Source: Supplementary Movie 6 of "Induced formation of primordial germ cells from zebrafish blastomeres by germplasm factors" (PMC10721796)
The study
The authors inject one-cell fish embryos with mRNAs for nine zebrafish germplasm factors, the maternal products linked to primordial germ cell (PGC) formation. They transplant cells from these embryos into host embryos and test what the cells become.

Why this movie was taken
It belongs to the cross-species test. Donors are Gobiocypris rarus, a small cyprinid fish, injected with the nine zebrafish mRNAs and with GFP-UTRnanos3 mRNA, a reporter used to mark putative PGCs. In the general protocol, 10-20 donor cells are moved at about 4 h post-fertilization into a zebrafish host of the same age whose own PGCs were depleted with a dnd morpholino. One embryo is shown in a single panel: green is GFP in donor cells, grey is transmitted light. The printed clock runs from 0 to 165 min; zero is not defined. The host's exact stage, its strain in this movie and the scale are not given.

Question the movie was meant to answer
Where are the labelled donor cells in a host of another species, and does their arrangement change over time?

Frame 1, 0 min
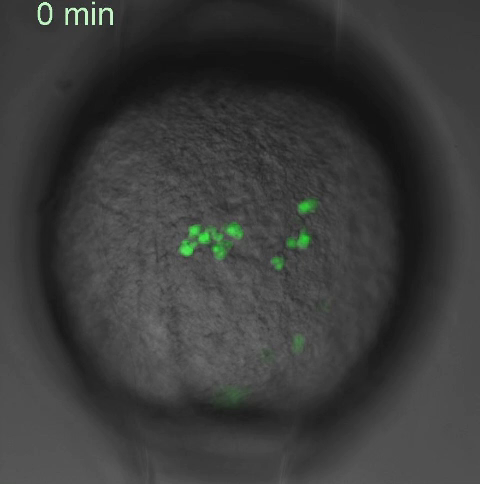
The host is a zebrafish embryo whose own germ cells should have been removed by blocking Dnd, which PGCs need to survive and keep their identity. That leaves the host's somatic tissue as the environment for the *Gobiocypris rarus* donor cells. In normal zebrafish, PGCs inherit germplasm, become motile by blebbing, and follow the chemokine Cxcl12a through the receptor Cxcr4b toward the future gonad (PMC8260996). The nanos3 3′UTR makes GFP persist in PGCs, where germplasm proteins including Dnd shield the mRNA from miR-430, while somatic cells clear it. GFP is therefore a sign of germ-cell-like regulation, though early protein can linger. The test is whether cells given nine zebrafish factors can read another species' guidance cues.

At clock zero the host is still nearly spherical, but its tissue has already begun to form a body axis: a faint lengthwise crease runs from beside the main donor cluster toward the embryo's rim. It is therefore probably near the end of gastrulation or just past it. The donor cells are already dispersed: a loose cluster lies next to the crease, a few single or paired cells lie farther lateral, and fainter ones, probably deeper or out of focus, lie nearer the rim where the crease leads, with a blurred GFP patch at the rim itself. Most are rounded or lobed, which could reflect blebbing or touching neighbours. One frame cannot show whether they migrate actively or are carried by host tissue.

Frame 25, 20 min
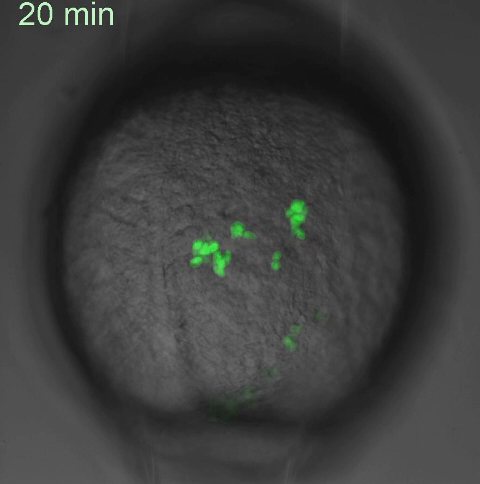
The donor cells are changing shape and swapping neighbours between successive five-minute images, which favours active motility over passive carriage. By 5 min two or so cells have pulled away from the edge of the main cluster as a curved, stretched pair, then round up again nearby. In the side group, separate cells stretch into a chain and by 20 min gather into a compact clump. Neighbouring donor cells shift differently, so a uniform drift of host tissue cannot explain this, though local tissue movements probably contribute.

In zebrafish, PGCs alternate between polarized phases, in which they advance, and apolar phases, in which they protrude all around and stay put (PMC8260996). These cells may be doing the same, but individual blebs are not resolved and several such switches could fit between two images. One bilobed cell or touching pair has loosened into two bodies; without visible mitosis, division and loosening remain equally possible.

The main groups stay in much the same region, so there is local rearrangement but no clear directed migration yet.

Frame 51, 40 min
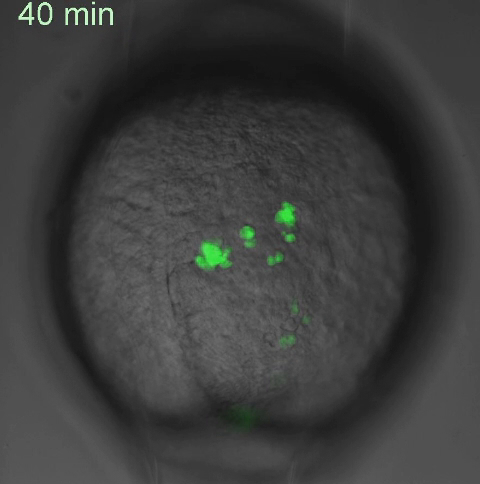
The donor cells keep remodelling their contacts, and the groups now draw closer together. The largest cluster, still split into two lobes at 20 min, closes into a tight mass by 25-30 min; its stronger GFP could come from cell overlap rather than more reporter. Next to it, an intermediate cell stretches at 25 min and is rounded again by 40 min. The side group sheds a single cell that stays close by, while a small donor pair turns through a large angle.

The side group has also shifted toward the main cluster. Cxcl12a guidance could do this, but so could convergence of the host tissue, which in zebrafish carries lateral cells toward the dorsal axis; a furrow sharpening beside the main cluster suggests the host is reshaping too. Host flow does not explain the fainter cells so easily. The leading one advances toward the brighter groups by about two to three cell widths, while the host tissue nearby drifts the other way, toward the rim, so it is probably crawling. Behind it, one oval cell becomes a doublet by 35 min, possibly by division. Shape changes and this advance both favour active migration, but they do not yet prove chemotaxis.

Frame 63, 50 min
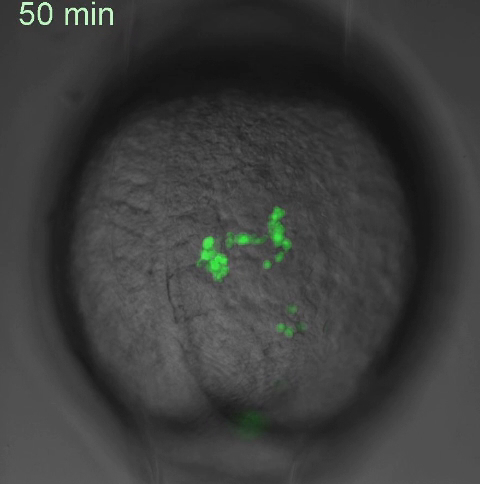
The donor cells switch from compact clumps to strung-out chains, so the tight packing at 30-40 min was a temporary contact state rather than stable aggregation. By 45 min the main cluster has loosened into lobes and individual cells, and the side group has lengthened into a column. The rounded intermediate cells extend into a row that nearly bridges the two groups by 50 min; whether this is one stretched cell or several in line is not resolved. The small pair splits, and one cell shifts toward the column's end.

These changes run along different axes while the nearby host furrow stays almost in place, which strengthens the case for active crawling, although local host cell intercalation could also pull clusters apart. Zebrafish PGCs lower their E-cadherin when they start to migrate and crawl with little adhesion (PMC8260996), so the chains may reflect weak adhesion between donor cells or a shared path through host tissue.

Beneath the regrouping the donors are gathering: their overall spread is now about three quarters of that at clock zero. The main cluster has moved with the furrow-side tissue, and host convergence accounts for more than half of the narrowing between it and the side group. The fainter cells, however, have advanced about four cell widths toward the others against the tissue drift, which passive carriage does not explain. A shared cue or mutual attraction could; chemotaxis remains unproven.

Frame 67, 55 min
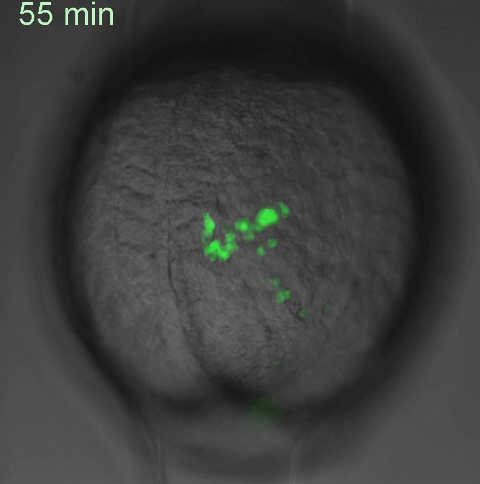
The donor cells keep rearranging and drawing together. The shift they appear to share with the host tells nothing about migration or tissue flow, because the surrounding chorion moves with them: the field was repositioned between these two images. Once that is discounted, the host tissue has tipped only slightly.

Against this nearly stationary tissue, the donor cells move individually. The side column collapses from a chain into a compact mass in five minutes and closes on the main cluster. The bridging row breaks into rounder bodies, and the main cluster opens into an arc whose upper cell stretches out, fitting the polarized phase of a motile PGC. The fainter cells advance about two cell widths farther than the tissue toward the brighter groups, leaving one or two behind.

The donors' overall spread therefore narrows again, along the axis as well as across it. Convergence of host tissue mainly predicts the narrowing across the axis; the fainter cells' advance along it favours crawling, though deeper tissue layers may flow differently and the slight tipping changes apparent distances.

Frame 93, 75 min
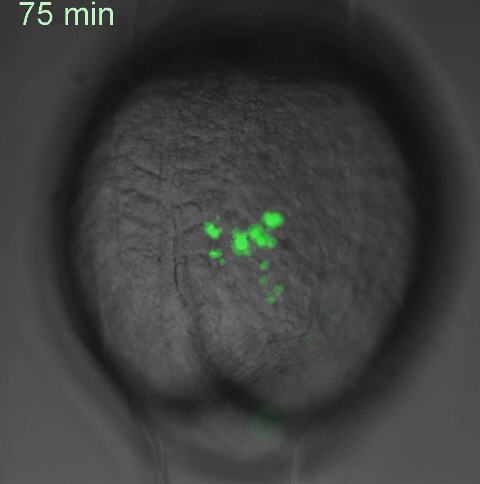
The donor cells disperse the main cluster and then regroup, and much of it leaves the furrow side to join the side group. By 60-65 min the main cluster opens into many separate bodies that mingle with the bridging cells. By 70 min these sort into two small groups that stay near the furrow and a larger share that condenses into a bright mass beside the side group. This split argues against convergence alone, because cells from one cluster took different paths while the furrow shifted only slightly; active motility with changing adhesion fits better. Tiny bodies beside the groups could be blebs, fragments or small daughter cells.

The fainter cells still advance toward the side mass and form a loose string reaching it, while the tissue around them drifts slightly the opposite way. Overall the donors now occupy a territory about half as wide as at clock zero, so they are gathering even as individual clumps break and re-form. The region they share lies lateral to the furrow rather than on it.

The host's transverse creases flank the furrow and are probably early somite boundaries, so the donors are gathering beside segmenting trunk tissue. Whether a host cue marks this region or the donors attract one another cannot be told here.

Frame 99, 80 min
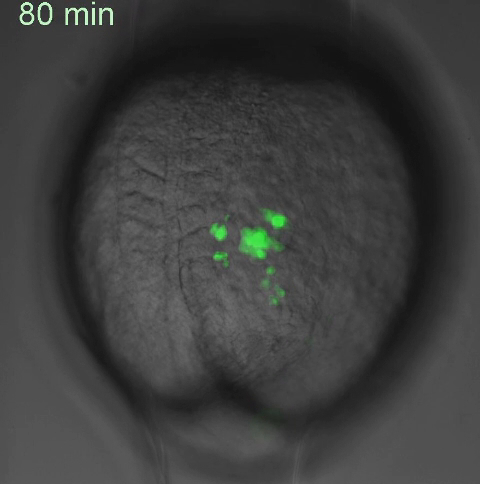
The donor cells in the side mass pack together again while the host tissue carries all the groups sideways. The axial furrow, the two small furrow-side groups and the fainter string shift in the same direction by comparable amounts, so most of this displacement is passive. The bright body that was on the furrow side of the mass moves farther than the tissue and joins its neighbours, away from the furrow. The merged mass has an angular, many-pointed outline, as crawling or mutually adhering cells could produce, though overlapping cells would look similar.

The outermost body shows its own change: rounded before, it now has a wedge-shaped extension. This fits a PGC polarizing for a run, but it could be a second cell emerging from behind.

Regular transverse creases on both sides of the axial furrow now look convincingly like somite boundaries, so the host is segmenting. The furrow-side groups stay at the lateral ends of these creases, perhaps held by local cues or contacts.

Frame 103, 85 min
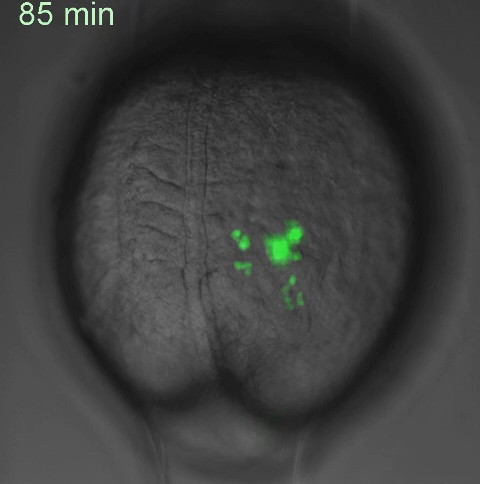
The host carries the donor cells along almost as one sheet, so most of the displacement in these five minutes is passive. The axis, the medial groups, the main mass and the fainter string all shift sideways by similar amounts while the surrounding chorion stays still, so the embryo has rolled inside its chorion. Two straight borders now flank the axis, with somite creases clear on one side; tissue cannot differentiate that fast, so the roll has simply brought the axis into better view. The furrow followed so far is probably one lateral border of this axial strip, likely notochord or neural tissue, so the medial donors lie beside or over paraxial mesoderm.

Relative to that tissue, the donors still remodel. The outermost body lags behind and now touches the main mass, which draws in its points and becomes compact. The upper medial pair loosens into two bodies, while the fainter cells form a curved row. These changes fit continuing motility and changing adhesion, though the altered view contributes. All clearly visible donors remain on one side of the axis, with no net approach to it.

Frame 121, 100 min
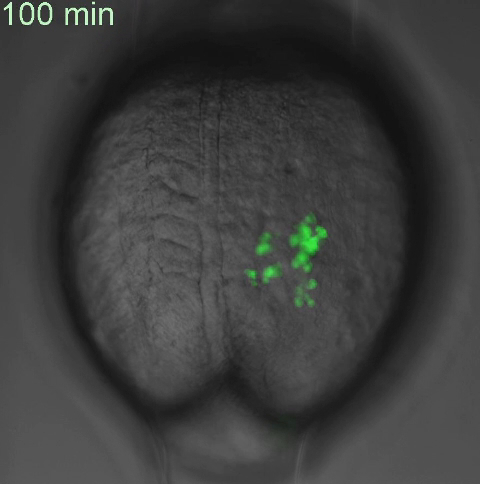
The donor cells loosen their contacts again and sort along different paths, so the compact mass at 85 min was another temporary contact state. By 90 min it opens into several rounded bodies; by 95 min a short chain extends from it toward the axis, and by 100 min part of that chain has separated and lies beside the lower medial cells. The rest spreads into a lobed column, its lower end near the fainter cells. More bodies are now distinguishable, but unpacking explains this without division.

The axis keeps shifting sideways and now looks straighter, with the tail-end notch (probably) more symmetrical, supporting a rolling embryo. Relative to the axis, the main group ends slightly farther away while the lower medial cells end closer. Rolling can distort distances, but the split within one mass favours active motility with weak, changing adhesion. In normal zebrafish, PGCs gather beside somites 1-3 at about 10.5 h and then move to somites 8-10 (PMC3171466). These donors share one compact territory beside the paraxial tissue, but its somite level cannot be counted here because the front somites lie over the rim, and the cells have not merged into one group.

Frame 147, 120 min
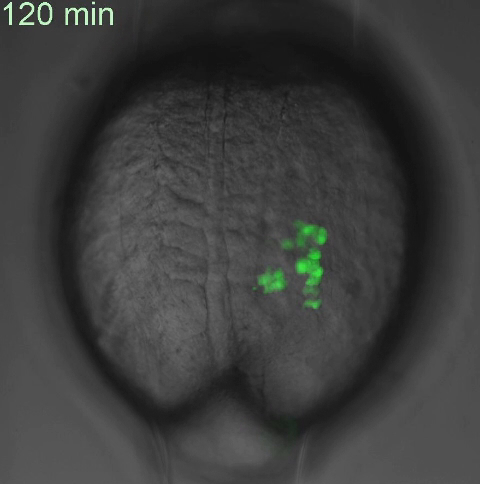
The donor cells exchange partners across the gap between groups and end up in two sets: a compact medial cluster and a long lateral column. By 105 min the two lower medial bodies join. By 110 min most of the upper medial pair has apparently moved down to join them, leaving one faint cell behind, and a stretched process or row of cells links them to the main mass. This bridge breaks by 115 min, while the leftover cell moves laterally and comes up against the upper main group by 120 min. If these identities hold across five-minute gaps, neighbouring cells took opposite paths, which is hard to explain by tissue flow and supports active motility.

The column now runs roughly parallel to the axis and meets the fainter string, its distance from the axis nearly unchanged. Somite creases, now faintly visible on the donor side too, place it probably lateral to the somites. Normal zebrafish PGCs also line up along the lateral mesoderm border, so the donors may be responding to host cues, but confinement by tissue boundaries could produce the same alignment.

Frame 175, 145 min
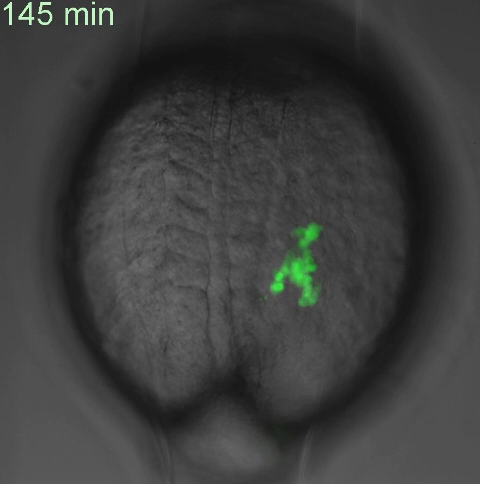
The donor cells join their two sets into one, mostly within a single five-minute step. The gap between them was never more than about one or two cell widths. The medial cluster lengthens at 130 min, rounds up by 135 min, then leans obliquely toward the column at 140 min; through all this its centre keeps nearly the same distance from the axis, so it changes shape without yet migrating. By 145 min it has strung out into a chain that meets the column, and its medial edge has moved about one cell width farther from the axis since 120 min. The upper lateral cells first spread and then compact.

The axis and nearby tissue are almost still, and convergence of host tissue would carry cells toward the axis, so this lateral reach is probably active. Whether the chain crawls or is pulled by adhesion to the column cannot be told. PGCs without guidance can also turn away from a barrier such as the notochord (PMC8260996), but these cells lie well clear of the axial strip.

Tiny GFP-positive bodies lag on the medial side of the cluster, so they are probably shed fragments or trailing bits of cytoplasm rather than leading protrusions.

The donors now form a branched network at or just beyond the lateral edge of the somites, whose creases are clearer on the donor side. A shared host cue, mutual adhesion or exclusion from somite tissue could each hold them there.

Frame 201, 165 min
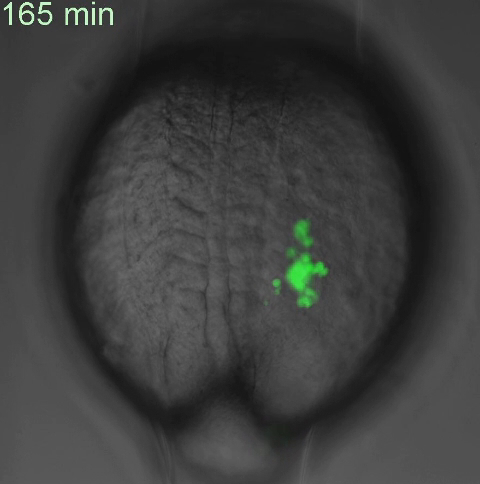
The donor cells finish the movie gathered into a dense mass lateral to the somites. The medial chain thickens into an arm at 150 min, thins at 155 min and is drawn into the mass by 160 min, while the upper group shifts about half a cell width toward the axis. Opposite movements beside a nearly stationary axis are hard to explain by tissue flow and fit crawling toward a shared region or mutual adhesion.

The mass remains dynamic: by 155 min a rounded cell or lobe emerges on its lateral side and becomes two-lobed, and by 165 min the upper cells loosen from it again. As the medial arm withdraws, a round body stays where the arm's tip was, with tinier ones beside it. The round body is as wide as the smaller separate donor cells seen earlier, so it is probably a cell left behind; the tinier ones are more likely fragments.

With little net travel of the mass, the cells may have reached an intermediate target. In zebrafish, PGCs gather beside the somites before moving on to the gonad, and single eel PGCs placed in zebrafish hosts also move about beside the somites and cluster with host PGCs (PMC3171466). The position suggests the *G. rarus* cells can respond to zebrafish cues, but without a Cxcl12a test or gonad colonization, neither chemotaxis nor germ-cell fate is proven here.

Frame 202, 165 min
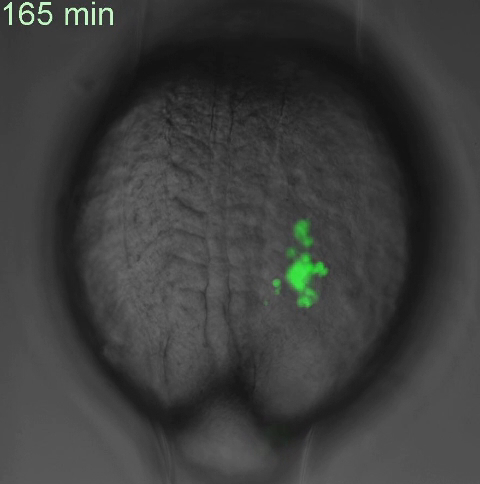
The donor cells and host show no change, and the clock still reads 165 min. This is the same time point repeated, so the stillness is not evidence that the cells have stopped migrating or settled at an intermediate target.

The end state therefore stands: the clearly visible GFP-positive *G. rarus* cells form one main cluster with a few looser neighbours beside the zebrafish host's somites, all on one side of the axis, with a small cell or bodies left on the medial side. A very faint, blurred GFP patch near the tail end suggests that some donor material lies outside this group. The movie shows that these cells survive, keep the reporter signal, and rearrange and gather in another species' embryo. Their summed GFP is roughly constant throughout, which fits stable reporter but does not show new synthesis. That is PGC-like behaviour, but this single embryo has no donor cells without the nine factors for comparison, so it cannot show that the factors cause it, and gonad colonization lies beyond the recording.

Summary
*G. rarus* donor cells carrying nine zebrafish germplasm factors move through a segmenting zebrafish host and gather lateral to its somites. The host, presumably depleted of its own PGCs, supplies the tissue and any guidance cues. GFP from the nanos3 reporter stays roughly constant, as expected if germplasm proteins protect its mRNA, though long-lived early protein would look the same.

At 0 min the host already shows a faint body axis, and the donors form a loose cluster, a side group and scattered fainter cells. Over the first 70 min they gather until their spread is about half the initial value, while clumps and chains form and break. Host convergence explains part of this, but the fainter cells advance about four cell widths by 50 min against the local tissue drift. Between 60 and 80 min the main cluster splits: some cells stay beside the somites while most join the side group. The common shift at 55 min is the field being repositioned; from about 80 to 100 min the embryo rolls inside its chorion. Relative to host tissue, the donors still exchange neighbours. By 120 min they form a medial cluster and a lateral column, which join at 145 min; the connecting arm is drawn in by 160 min. At 165 min one main mass remains, with a few looser neighbours.

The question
The movie answers this clearly for arrangement and partly for location. The clearly visible donors lie on one side of the host axis, and scattered groups (0 min) gather into a smaller territory (70 min), become a medial cluster plus a column (120 min), then mainly one mass lateral to the somites (165 min). A faint patch near the tail end may be donor cells outside this group. The most convincing active movements are the fainter cells' advance and the exchanges between neighbours. The position resembles the zebrafish route, where PGCs gather beside somites 1-3 and later 8-10 (PMC3171466), but the somite level cannot be counted here. One embryo, without uninjected donors or later gonad views, cannot show chemotaxis, germ-cell fate or that the factors cause the behaviour.

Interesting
First, the donors repeatedly form chains and clumps, then separate (50, 80, 120 min). Migrating zebrafish PGCs are reported to move in clusters without coalescing, whereas eel PGCs coalesce and separate again (PMC3171466), so donor species, incomplete loss of adhesion or a shared path could matter. The behaviour is clear, the cause uncertain. Membrane and cadherin reporters, with zebrafish donors for comparison, would test it.

Second, the fainter cells travel toward the other donors against the tissue drift (0-75 min), and the medial cells are later taken into the column, away from the axis (140-160 min). Cxcl12a, mutual attraction or adhesion, or exclusion from somites could cause this. I am fairly confident of active movement in the first case, less so in the second and of guidance in either. Tracking donors against labelled host nuclei, blocking donor Cxcr4b, or misplacing Cxcl12a would separate these.

Third, small GFP-positive bodies lag medially (120 min) and a larger round one stays where the arm withdrew (160-165 min). The larger is as wide as the smaller separate donor cells, so it is probably a cell left behind; the tiny ones could be shed cytoplasm or dying fragments. Nuclear and membrane labels with a caspase reporter, in confocal stacks, would tell.

